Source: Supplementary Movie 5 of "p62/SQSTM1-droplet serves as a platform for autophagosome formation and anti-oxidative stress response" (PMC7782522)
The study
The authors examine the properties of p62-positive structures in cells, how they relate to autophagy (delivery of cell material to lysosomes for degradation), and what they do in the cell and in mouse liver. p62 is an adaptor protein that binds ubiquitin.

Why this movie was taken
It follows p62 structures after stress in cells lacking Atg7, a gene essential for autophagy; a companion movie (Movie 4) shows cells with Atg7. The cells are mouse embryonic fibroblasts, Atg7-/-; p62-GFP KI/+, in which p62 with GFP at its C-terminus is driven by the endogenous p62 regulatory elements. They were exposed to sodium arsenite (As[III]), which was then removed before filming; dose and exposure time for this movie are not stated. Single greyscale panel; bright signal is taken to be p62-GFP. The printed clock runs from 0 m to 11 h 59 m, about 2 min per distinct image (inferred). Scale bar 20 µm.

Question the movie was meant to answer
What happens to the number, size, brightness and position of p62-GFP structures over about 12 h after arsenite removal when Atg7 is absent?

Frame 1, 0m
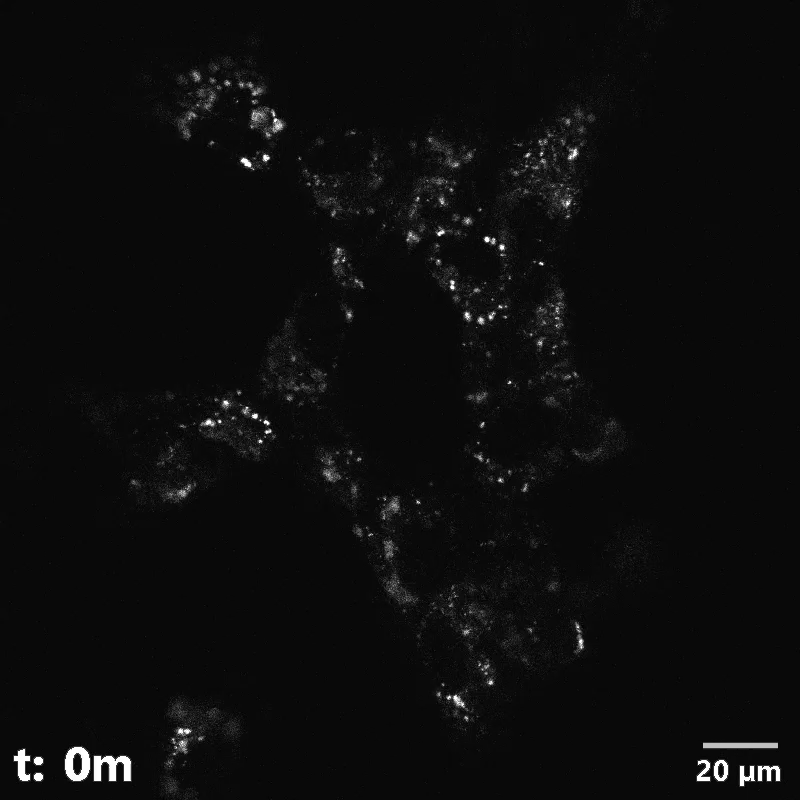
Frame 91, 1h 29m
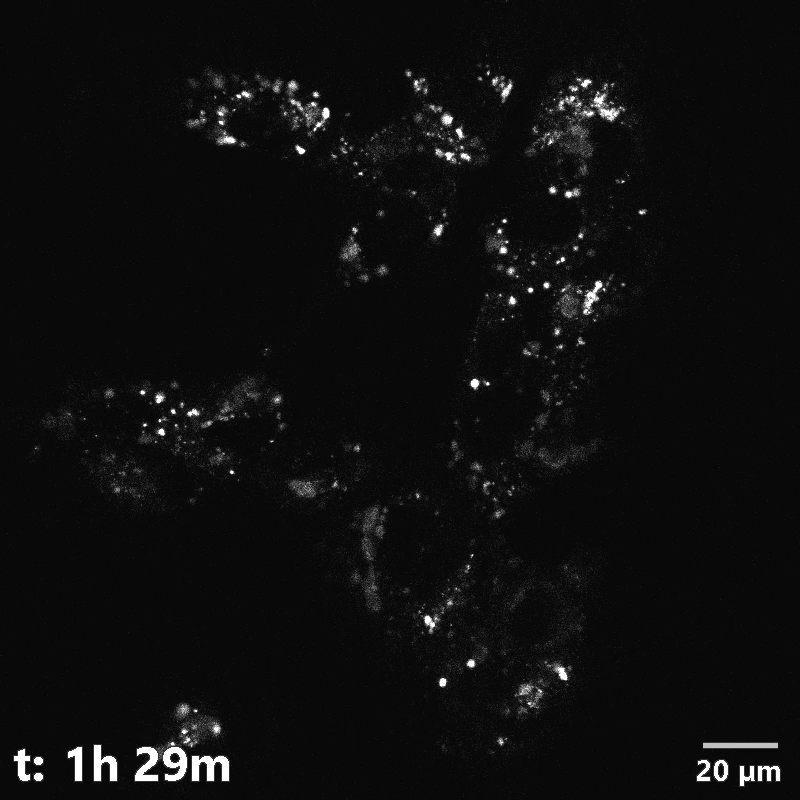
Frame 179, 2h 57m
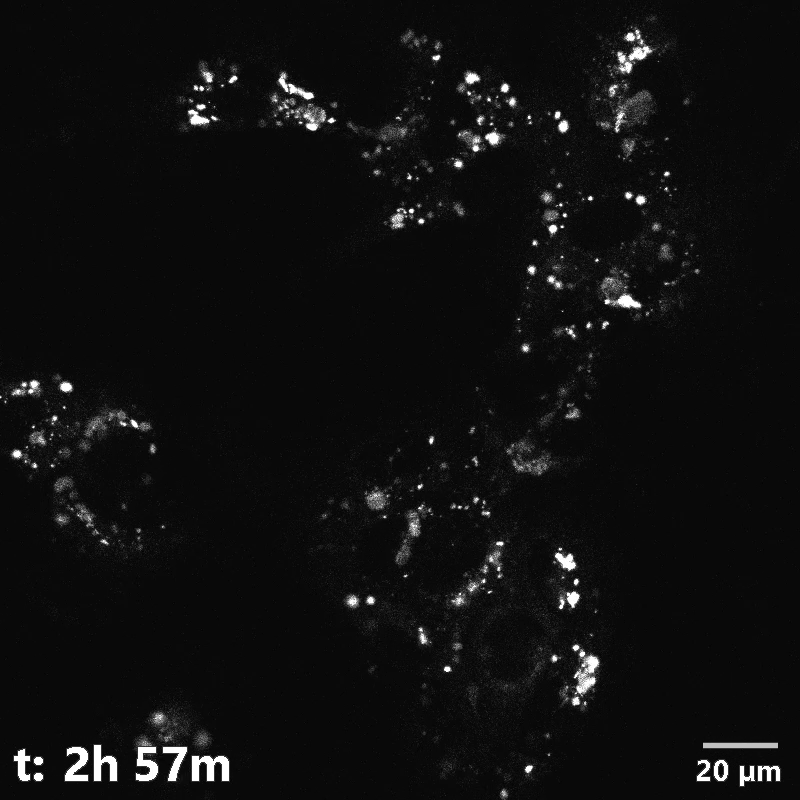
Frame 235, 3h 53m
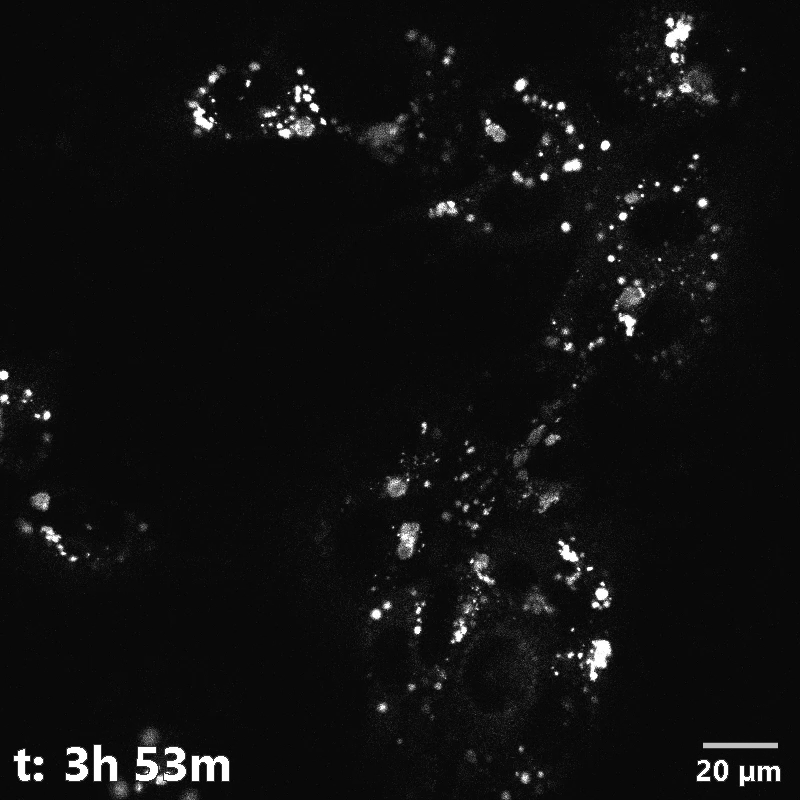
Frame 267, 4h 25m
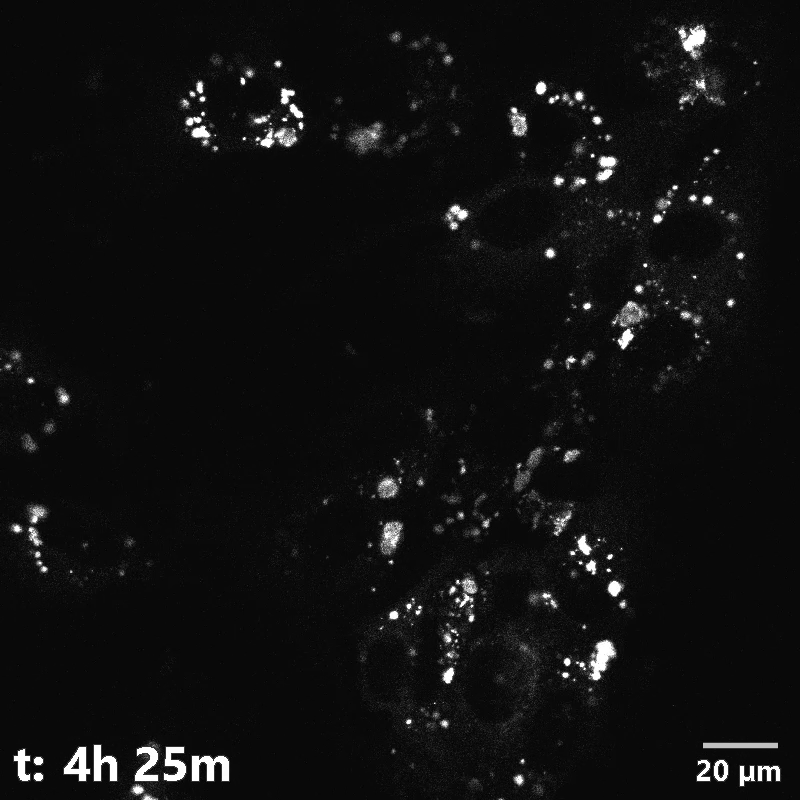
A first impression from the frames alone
Large dim p62 masses present at the start, not the brightest early puncta, become most of the dominant late bodies. Seen: at 0m there are small puncta and broad, weak, ragged masses several micrometres wide. Over hours the weak masses shrink in extent, brighten and become compact, near-round bodies. The weak column in the lower group draws in and yields a compact body that later lies isolated in the gap. Many early bright puncta stay small or are lost from view. Known: p62 accumulates in autophagy-deficient cells without stress. Inference: arsenite recovery may remodel old, loose p62 deposits into dense ones, by recruiting p62 or expelling other material, rather than only building new droplets. The background does not predict this lineage.

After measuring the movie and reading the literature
Some faint p62 deposits become dense round bodies
In one filmed field of autophagy-deficient cells recovering from arsenite, six of the ten largest late p62 bodies could be traced back to broader, fainter p62 deposits that rounded up and brightened, but only three were firmly followed from the first frame and an optical contribution was not excluded.

Several decisive tests cannot be run here: there is one optical plane, no film before arsenite, no label separating old from new p62, and no second Atg7-/- movie.

Cells without Atg7 cannot clear p62 normally. The authors say that after arsenite removal p62 structures in such cells remain and enlarge by fusing. I asked where the largest late bodies come from.

At time zero the bright objects are small (largest 6.5 µm2), and broad faint masses lie beside nuclei. Of the ten largest final bodies, six trace back to such a mass, three of them firmly from the first frame. The largest is unresolved, and three have mixed or unresolved origins. In the right-hand cell a dim mass becomes the larger round body, while the bright string beside it becomes a smaller one. So the lineage is real for some bodies, but 'most, from the start' goes beyond the count.

All four cleanly measured masses brighten, but they do not all shrink. The lower column shortens: area falls from about 99 to 57 µm2 by frame 241 while signal rises from 56k to 81k, in boxes set by hand. Its neighbour B brightens about fourfold without shrinking, and D grows before it contracts. The column gains signal from frame 291 to 561 with almost no puncta detected around it, then declines. Around B, puncta signal disappears as B gains, which fits fusion. Compaction, fusion and added p62 probably all contribute; their shares are not known.

Optics are the main threat because cells spread during filming. Three masses have edges about as sharp as later bright bodies, and dim and bright lobes sit side by side in one plane. But D is blunt throughout, some edge measurements failed, and my hazy comparison spots did not show that the test can detect defocus.

The Atg7-positive movie is a weak control. It starts with as many broad structures (seven each), though fewer dim ones, and I did not follow them individually. The HyD-LIR movie shows round bodies.

Supplementary Fig. S2 shows knockout p62-gels of different packing, without time order. The nearest paper, on the same cells, reports aggregates without arsenite and persistence after washout. I did not view its movies, which may show the same conversion.

Seen: faint masses becoming bright round bodies in one field. Untested: that they are old deposits, recruit dissolved p62, or expel other material. Unsaturated z-stacks begun before arsenite, with old and new p62 labelled separately, would decide.

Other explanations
1. Focus or cell-shape change as main cause: about 25%. Cells look contracted early and spread later, and one plane is shown. For: no z-stack, B and A brighten with little visible source, D is blunt, A dims after f561, edge test not validated. Against: column shortening in the plane, dim and bright lobes side by side, different timing per body.
2. Fusion of structures, the paper's reading, as sole cause: about 15%. For: lobes of A merge, puncta near B vanish as B gains, E takes in or abuts puncta, G and J start as mixed clusters. Against: A's gain with an empty ring, unless fusion happened above or below the plane.
3. Aggresome-like gathering near the nucleus: untestable without markers; it could be the route to compaction rather than an alternative.
4. GFP maturation, signal recovery or display scaling: constant background argues against a global offset, but not against part of the rise.
5. Dim signal not p62: unlikely for masses that become bright bodies; possible for the perinuclear pattern in Movie 4.

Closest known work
Nearest, opened: PMC4712822. Same knock-in and Atg7-/- MEFs: p62-GFP aggregates exist without arsenite, form sooner with it in Atg7-/- cells, and most large ones remain 12 h after removal (its Movie 5). What is left as new: that some large late bodies come from broader, fainter masses that densify. Its movies were not viewed, so they may already show this.

PMC13270050 (passages opened): Ser403 phosphorylation makes p62 bodies compact and gel-like; arsenite reduces body size in Huh-1. Same theme; different cells, during stress rather than recovery.
PMC12238652 (passages opened): p62 bodies in Atg7-deficient hepatocytes remain degradable; nothing on densification in those passages.
Abstracts only: PMC5939046 (p62 droplets fuse), PMC6322900 (polyglutamine clusters assemble into aggresomes), PMC4985067 (p62 in Mallory-Denk body maturation).

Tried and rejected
Background drift, duplicated or spliced frames: not found. Compaction at constant content as a general rule: fails for B, and D grows first. Focus: not excluded; the edge test was not validated. Automatic backward tracking failed or jumped for F and K and for early D, G, H, J, L; those early lineages are not claimed. C's early numbers dropped for contamination. Movie 4 as a clean negative: weakened, since its broad-structure count at f1 equals Movie 5's.

